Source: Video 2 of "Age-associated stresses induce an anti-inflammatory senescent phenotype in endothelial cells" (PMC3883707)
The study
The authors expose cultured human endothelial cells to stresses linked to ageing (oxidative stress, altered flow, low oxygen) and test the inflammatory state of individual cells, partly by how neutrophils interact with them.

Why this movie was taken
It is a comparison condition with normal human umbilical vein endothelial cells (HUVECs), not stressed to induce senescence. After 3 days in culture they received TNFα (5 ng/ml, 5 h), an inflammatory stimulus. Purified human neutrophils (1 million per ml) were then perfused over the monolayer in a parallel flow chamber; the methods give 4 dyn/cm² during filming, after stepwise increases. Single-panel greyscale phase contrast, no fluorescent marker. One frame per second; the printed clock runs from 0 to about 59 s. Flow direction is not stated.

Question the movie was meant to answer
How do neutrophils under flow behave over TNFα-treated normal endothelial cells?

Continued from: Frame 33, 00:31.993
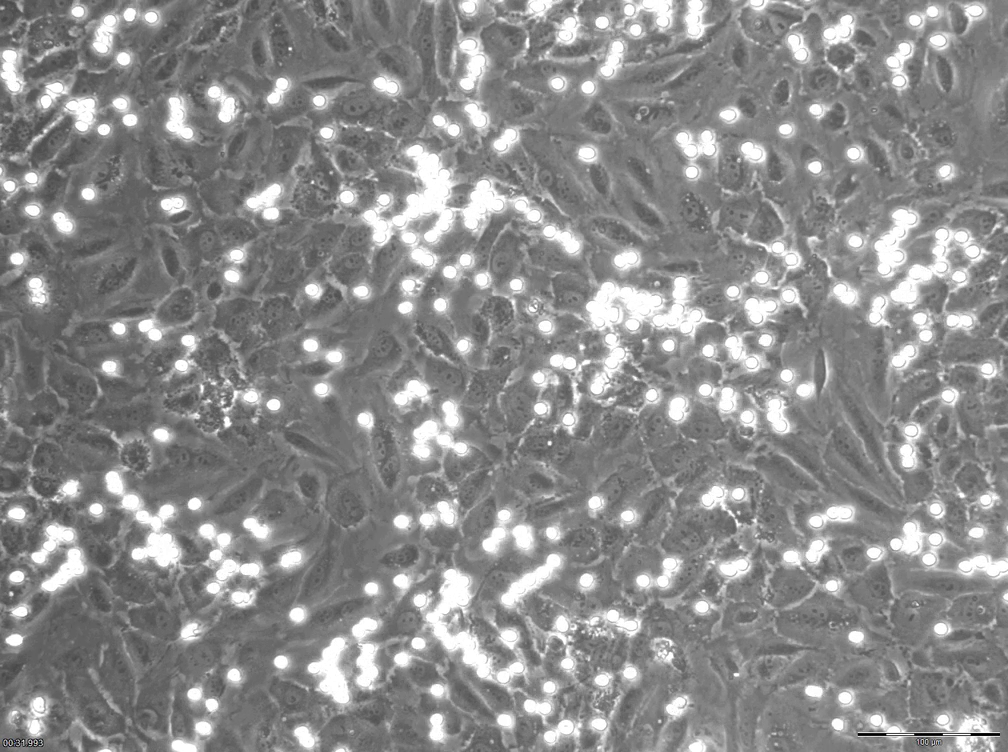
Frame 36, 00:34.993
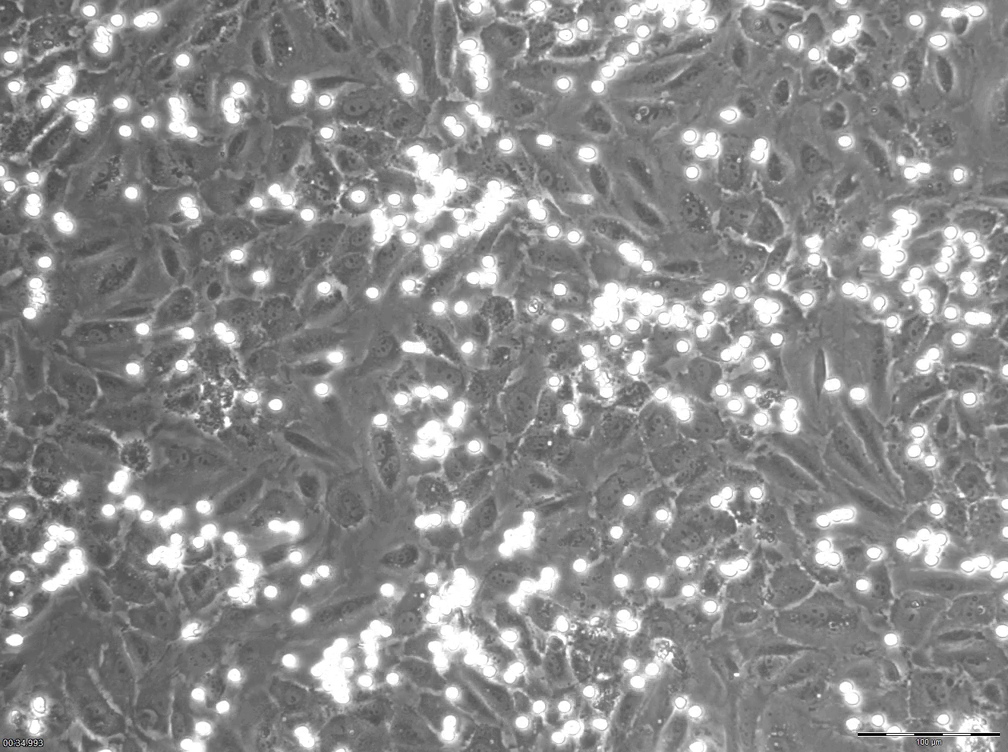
Arrested and weakly held neutrophils now meet on the same patch of inflamed endothelium, and only one loses its grip. Left of centre, a roller covers about 15 µm in a second to touch a stationary neutrophil, passes it at the same pace, then jumps about 40 µm and blurs along the flow. The touched cell and another close by keep their places throughout, which fits integrin–ICAM-1 arrest, though a long selectin pause remains possible. Brief contact neither stops the roller nor dislodges the fixed cell, supporting the view that contact alone makes a poor brake. The roller probably ran out of selectin bonds just downstream.

Beside the spindle-shaped endothelial cell, another single moves at roughly 15 µm/s, then slows to about 8 µm/s with no neighbour ahead, so endothelial bonds are probably the brake.

Below centre, trailing cells catch up and a loose group tightens as it creeps, as in the earlier traffic jams. No spreading or transmigration is evident.

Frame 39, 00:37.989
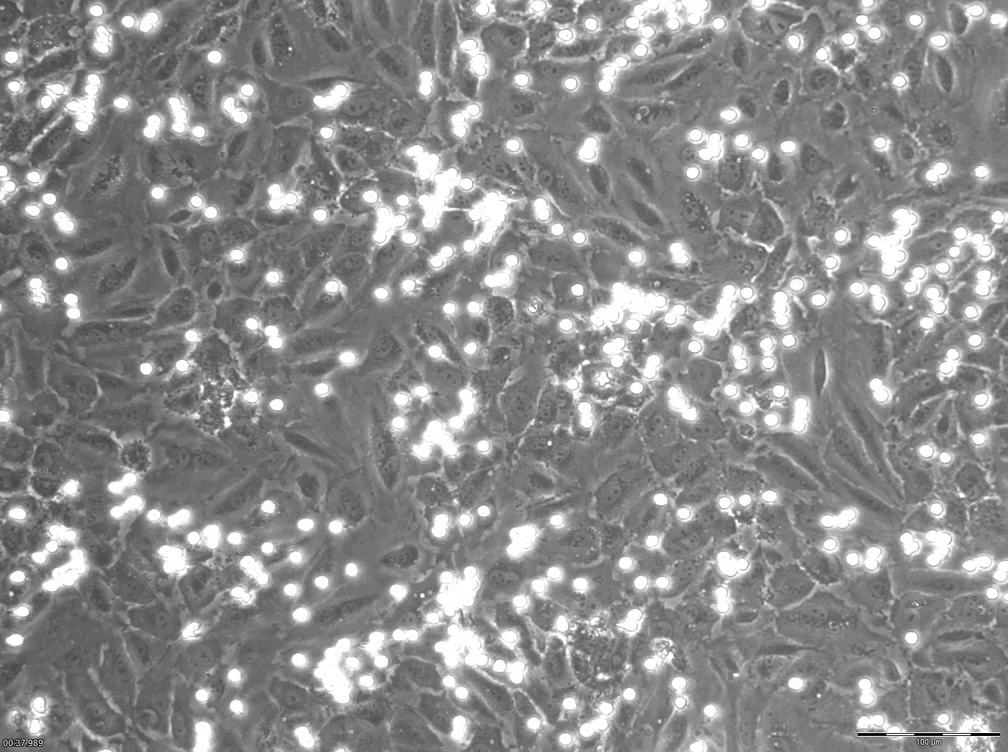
The inflamed endothelium can still brake neutrophils where no other neutrophil is there to help. Toward the lower right, a cell crosses sparsely occupied endothelium as a streak; one second later a round neutrophil, probably the same cell, sits a few tens of micrometres farther on, with no neighbour in contact. This favours endothelial selectins as the brake, although one later position cannot show whether it is arrested or rolling.

Just downstream of the spindle-shaped endothelial cell, two singles slow over the same stretch. The leader drops from about 7 to 3 µm/s with nothing ahead of it; the follower drops from about 12 to 8 µm/s, catches up, and the pair swings oblique to the flow. Other rollers slowed near here earlier, so selectin ligands may be locally dense, though crowding could contribute for the follower.

Above centre, a short chain splits: one member barely creeps while others roll on at about 9 µm/s. Scattered singles stay fixed, with no visible spreading or transmigration.

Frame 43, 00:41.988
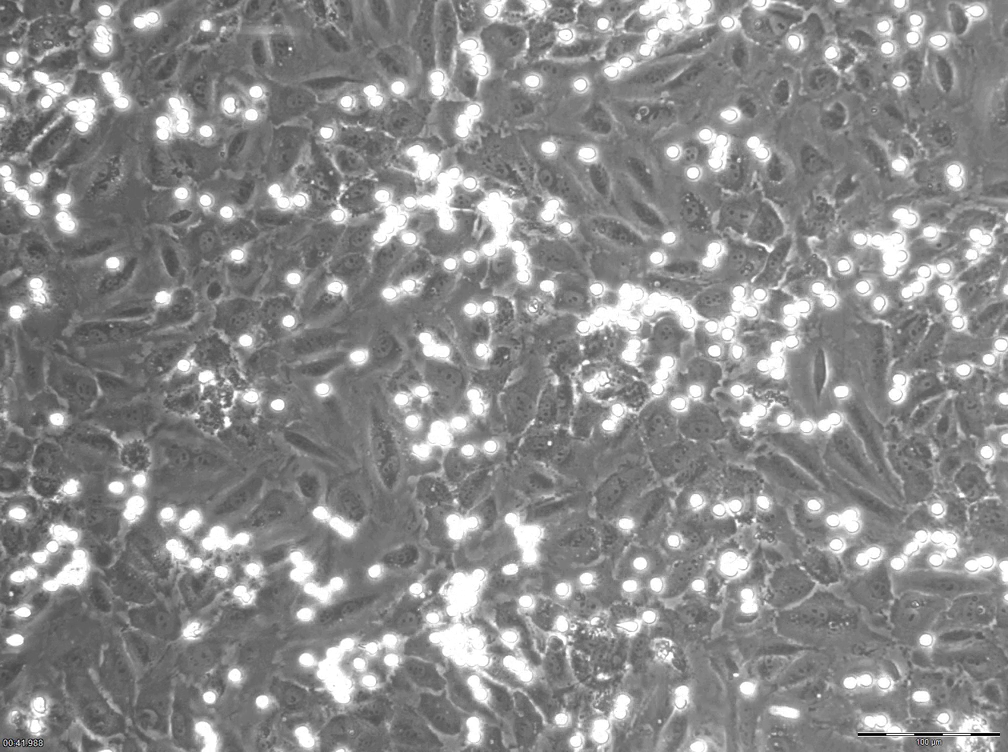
Neutrophils that touch one another still meet separate fates, because each depends mainly on its own grip. In a trio upstream of the spindle-shaped endothelial cell, one member keeps its place for the full 4 s. Its leader jumps about 13 µm in the first second, then rolls at 7–10 µm/s, while the rear cell creeps around the held one at roughly 2–6 µm/s. The stationary cell may be integrin-held or pausing; the others are probably on selectins alone.

Below centre, a lone roller speeds up from about 4 and 6 to 24 µm/s, then slows to 13 with nothing touching it, again favouring endothelial bonds as the brake. Two neighbours just downstream keep near 6 µm/s.

The clump right of centre stretches downstream into an arch as its leading members reach a slowly creeping pair, so slow rollers as well as fixed cells can seed a queue. Streaked cells in the lower right show that fast travel continues. Left of centre, one fixed neutrophil now has a notched rather than smooth edge where neighbours have rolled off it, perhaps an early shape change after arrest. No transmigration is evident.

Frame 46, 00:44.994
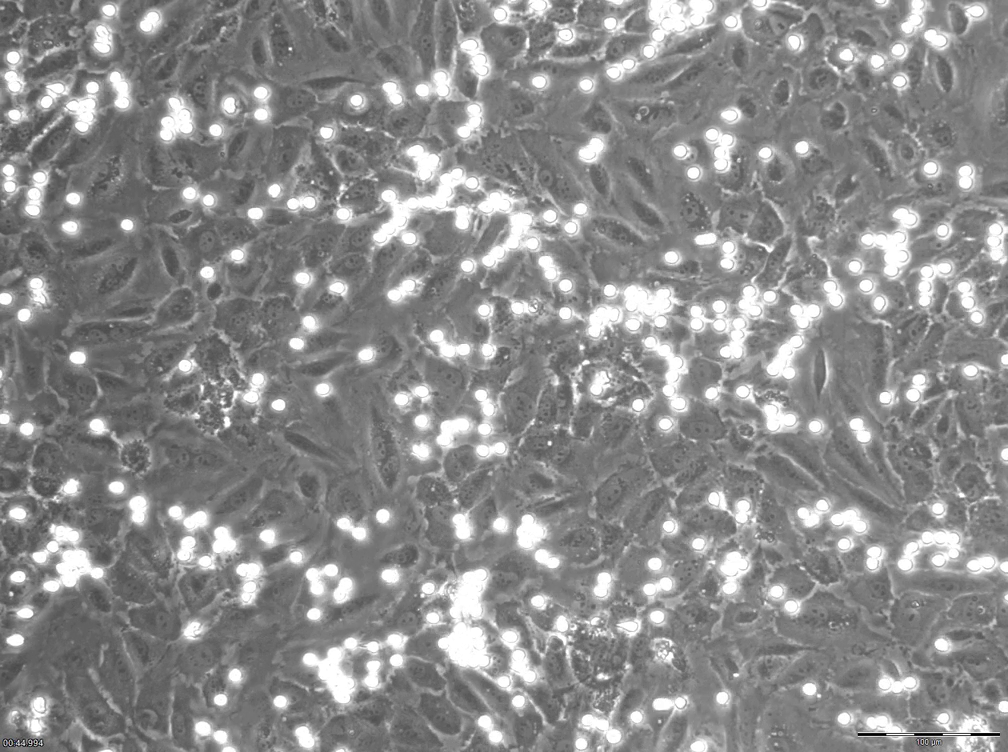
Neutrophil queues keep breaking up, and the arch right of centre now parts in the middle. Its rear cells bunch into a compact clump while its front members nearly stall beside the slow pair and a gap opens between them. The cells are therefore held mainly by the endothelium rather than by one another.

Below the clump, a touching pair separates onto bare endothelium. The leader covers about 25, 10 and 4 µm in successive seconds, while the rear cell quickens from about 3 to 6 µm/s. With no neighbour in contact, their converging speeds probably reflect selectin bonds being regained by one cell and lost by the other.

Beneath the spindle-shaped endothelial cell, a doublet stays together as its rear member swings around to the front, as expected if flow pivots it around a better-held partner. Its two nearest upstream neighbours creep steadily at about 1–2 µm/s, so they are rolling very slowly rather than firmly arrested.

Left of centre, a neutrophil fixed since the start, now clear of its neighbours, has a rough, lobed outline and a bright area about 40% larger than at 0–10 s. It is probably starting to spread or ruffle after arrest. No transmigration is evident.

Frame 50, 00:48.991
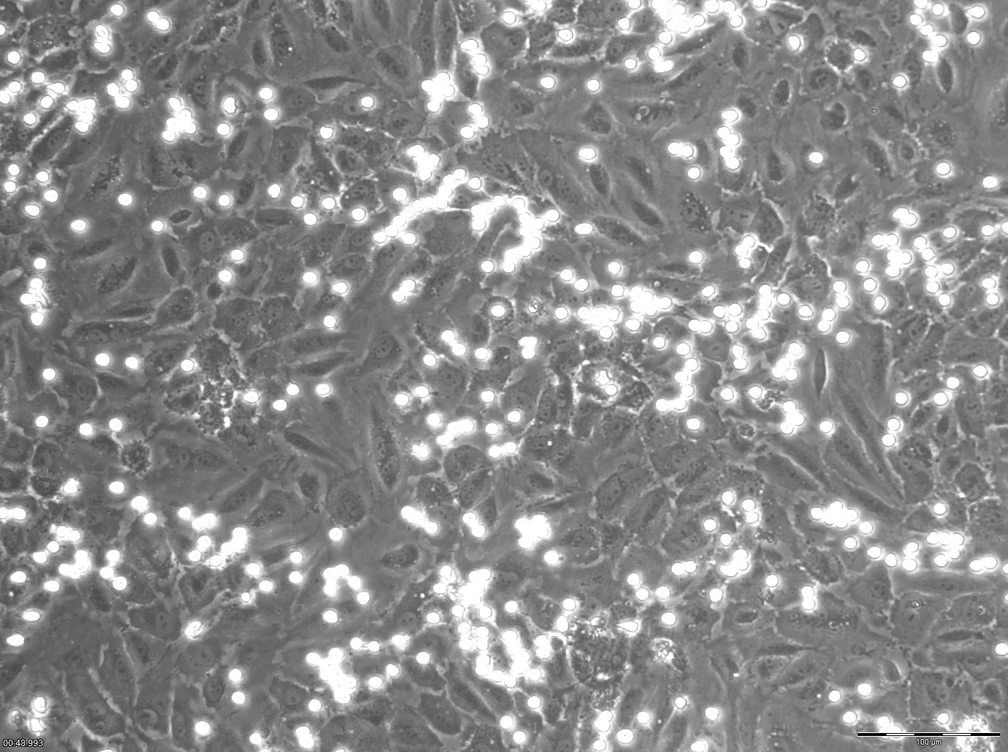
Neutrophils on the inflamed endothelium can leave a queue as newcomers arrive, so a queue may persist while its membership changes. Just left of centre, the leading cell of a short chain jumps about 23 µm within a second and joins a single cell, and the new doublet rolls on at roughly 8 µm/s. Meanwhile streaked cells approach from upstream; one slows sharply beside the chain and nearly stops. The other has probably joined the chain and may have bumped the leader loose, though chance loss of selectin bonds would also explain its departure.

Lower down, a pair catches up with a lone roller. The trio shifts about 15–20 µm, then creeps at only about 3 µm/s, so joining neighbours does not prevent recovered braking. Right of centre, another cell rolls at about 2–6 µm/s until it touches the nearly still base of a column, extending that queue.

A close pair and several singles nearby keep their places, which still favours integrin arrest. One fixed neutrophil left of centre stays rough-edged where others remain smooth, which fits early spreading. No transmigration is evident.

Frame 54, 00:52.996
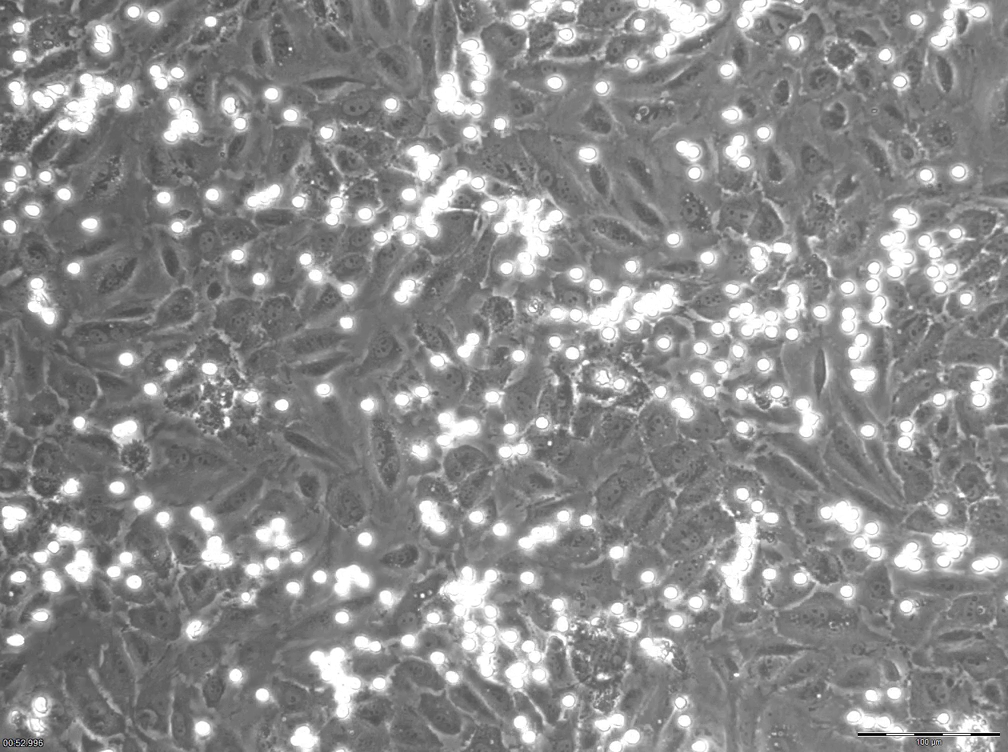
Neutrophils are gathering into one queue while neighbouring groups come apart, so crowding and individual grip keep reshaping the groups. Near the lower right, a trailing doublet advances about 14 µm in one second and meets slowly rolling cells. They close up into a column across the flow that creeps at roughly 2–4 µm/s. Locally dense selectin ligands could slow neighbouring lanes alike, although cell contacts may help hold the column together.

Just below centre, a compact clump strings out as its leader pulls ahead by about 30 µm and its rear barely moves. Beside it, a single neutrophil creeps 1–2 µm/s for two seconds, skips about 30 µm, then slows to 11 µm/s without contact. It was therefore pausing, and endothelial bonds probably braked it again.

The nearly still column right of centre loosens into slow rollers, so its stall was temporary. Scattered singles stay fixed, and the rough-edged one left of centre keeps its irregular shape, so that change is not a passing flicker. No transmigration is evident.

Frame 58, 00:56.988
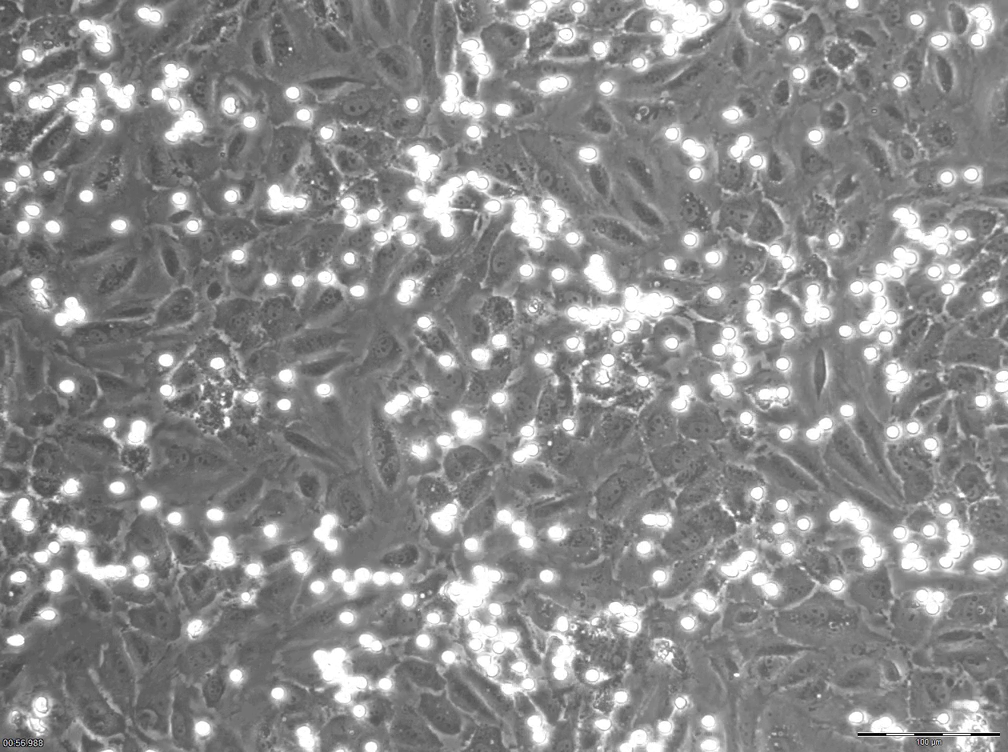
Neutrophils are leaving shared queues one at a time, so the column that had just gathered near the lower right does not last. It holds for about a second, then upper members roll off singly while a compact lower remnant barely moves. This weakens the idea that contacts bind the column together and again points to each cell's own selectin bonds.

A trio below the spindle-shaped endothelial cell sits still for a second, then unravels: the first cell covers roughly 10, 14 and 6 µm in successive seconds, the second follows at up to 5 µm/s, and the third barely creeps. Upstream toward the lower left, a compact clump strings into single file.

Below and right of centre, a rear cell catches its leader and the doublet then moves about 23 µm in one second, so contact did not brake it.

Scattered singles remain fixed, favouring arrest; nearly all are round, and the rough-edged cell left of centre is an exception. No transmigration is evident, but under a minute may be too short to exclude it.

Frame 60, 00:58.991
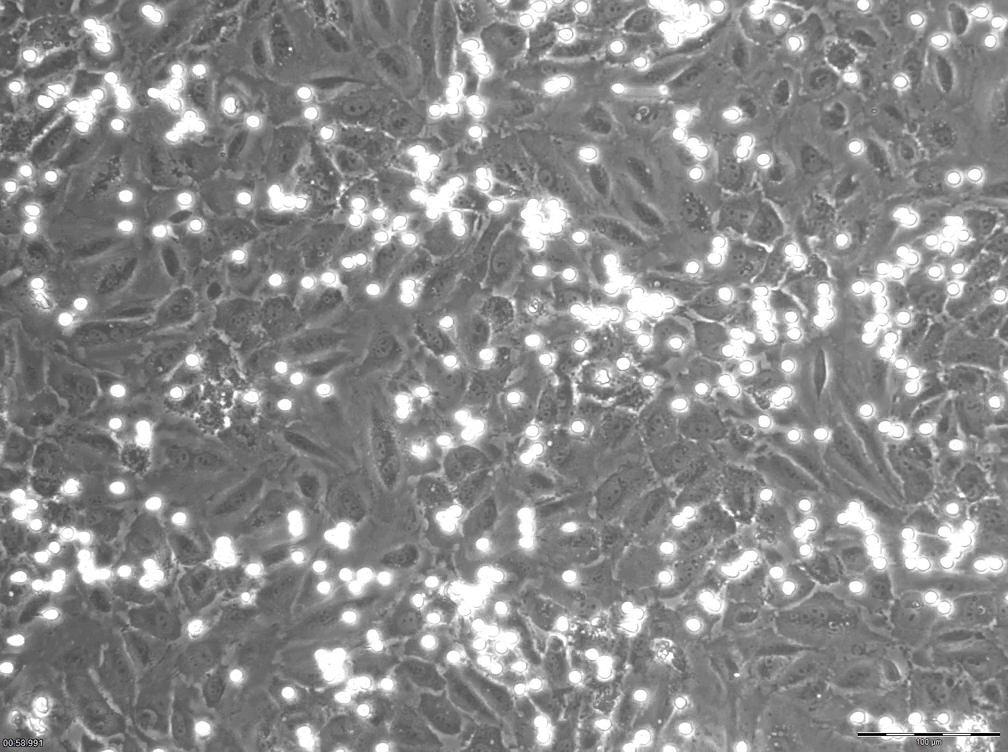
Neutrophils keep rolling, skipping and being recaptured to the end of the movie. In the upper part right of centre, a cell creeps, then appears as two bright spots about 30 µm apart joined by a streak. It probably lost its selectin bonds and was caught again within one exposure, although a fast cell passing a held one could look similar. Below the spindle-shaped endothelial cell, one member of a touching pair appears to skip about 35 µm in a second and slow beside a still neutrophil, while its partner creeps at 2–3 µm/s.

Farther below, a doublet turns from lying along the flow to across it, then oblique, while moving about 10 µm/s, so both cells probably exchange holds as it tumbles. Columns right of centre creep together, so some queues outlast others.

Scattered singles remain fixed. The rough-edged one left of centre ends with its body centred about 2 µm upstream of its start, against the flow, which suggests active shape change. Over this minute, TNFα-treated normal endothelium supports mostly unstable rolling, with arrest likely in a minority, early shape change in at least one arrested cell and no visible transmigration.

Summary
TNFα-treated HUVECs brake neutrophils carried over them by flow. The likely molecules, known from other work but not labelled here, are selectins for rolling and integrin–ICAM-1 bonds for arrest. Hundreds of neutrophils were already attached at 0 s. From 4 s, many rolled in one direction; tracked movers averaged about 3 µm/s over 4 s (middle half 1.6–4.8 µm/s). Cells repeatedly let go, skipped tens of micrometres in a second (up to about 90 µm) and were braked again (16, 29, 45 s). In other work, breaking one load-bearing tether makes a rolling neutrophil jump forward (PMC4928115). Some near-still cells later escaped (26, 53 s), so stillness over a few seconds is not arrest.

Clumps behaved mainly as traffic jams: they gathered behind slow cells, exchanged members and broke up (19, 32, 49, 57 s). Roughly 70 spots stayed occupied all minute, among about 310 cells detected per frame; one cell above centre keeps its place while rollers touch and leave it. Newcomers kept arriving, so coverage stayed nearly constant. Nearly all cells stayed round, but one fixed neutrophil left of centre became rough-edged by about 40–45 s. No transmigration was seen.

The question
Over TNFα-treated normal endothelium, neutrophils under flow mostly roll, unevenly and reversibly, while a minority, perhaps a fifth, probably arrest. The movie answers the descriptive question clearly for rolling: displacements between 0 and 4 s show it, and the sequences at 16, 26, 29 and 45 s show release and recapture. It answers partly for arrest, because cells fixed from 0 to 59 s fit integrin adhesion but no molecule is reported. One minute is too short to exclude transmigration or wider spreading. Video 1 of the same paper, which looks like the untreated normal monolayer but has no caption, holds only about five bright cells, consistent with TNFα causing most of this adhesion. How senescent cells differ needs monolayers filmed under the same flow and magnification, with cells counted and tracked.

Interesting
First, some patches stay crowded although their members change, notably right of centre and in the upper centre. Local occupancy in the first and last 10 s correlates at about 0.7, and still about 0.5 when fixed cells are excluded. Individual endothelial cells may display more E-selectin, or fixed neutrophils may seed queues. The persistence is clear, the cause uncertain. Staining E-selectin in the same field afterwards, then mapping it against neutrophil dwell time, would test this.

Second, apparently arrested cells are not all alike. Several near the upstream edge drift gradually downstream by about 3–6 µm over the minute, while others move less than 1 µm and endothelial landmarks do not move. This could be bond stretching, very slow rolling or early crawling. The fixed cell left of centre instead roughens, its bright area grows by about a third, and its centre shifts about 2 µm upstream, which suggests early spreading. Longer filming with β2-integrin or Mac-1 blockade would separate these.

Third, a few endothelial cells look granular and might be stressed or dying, yet neutrophils are no denser around them than at random places (about 3.5 against 3.4 cells within 35 µm). Any preference for them is therefore unsupported here; viability dyes and more fields would be needed to find a small one.

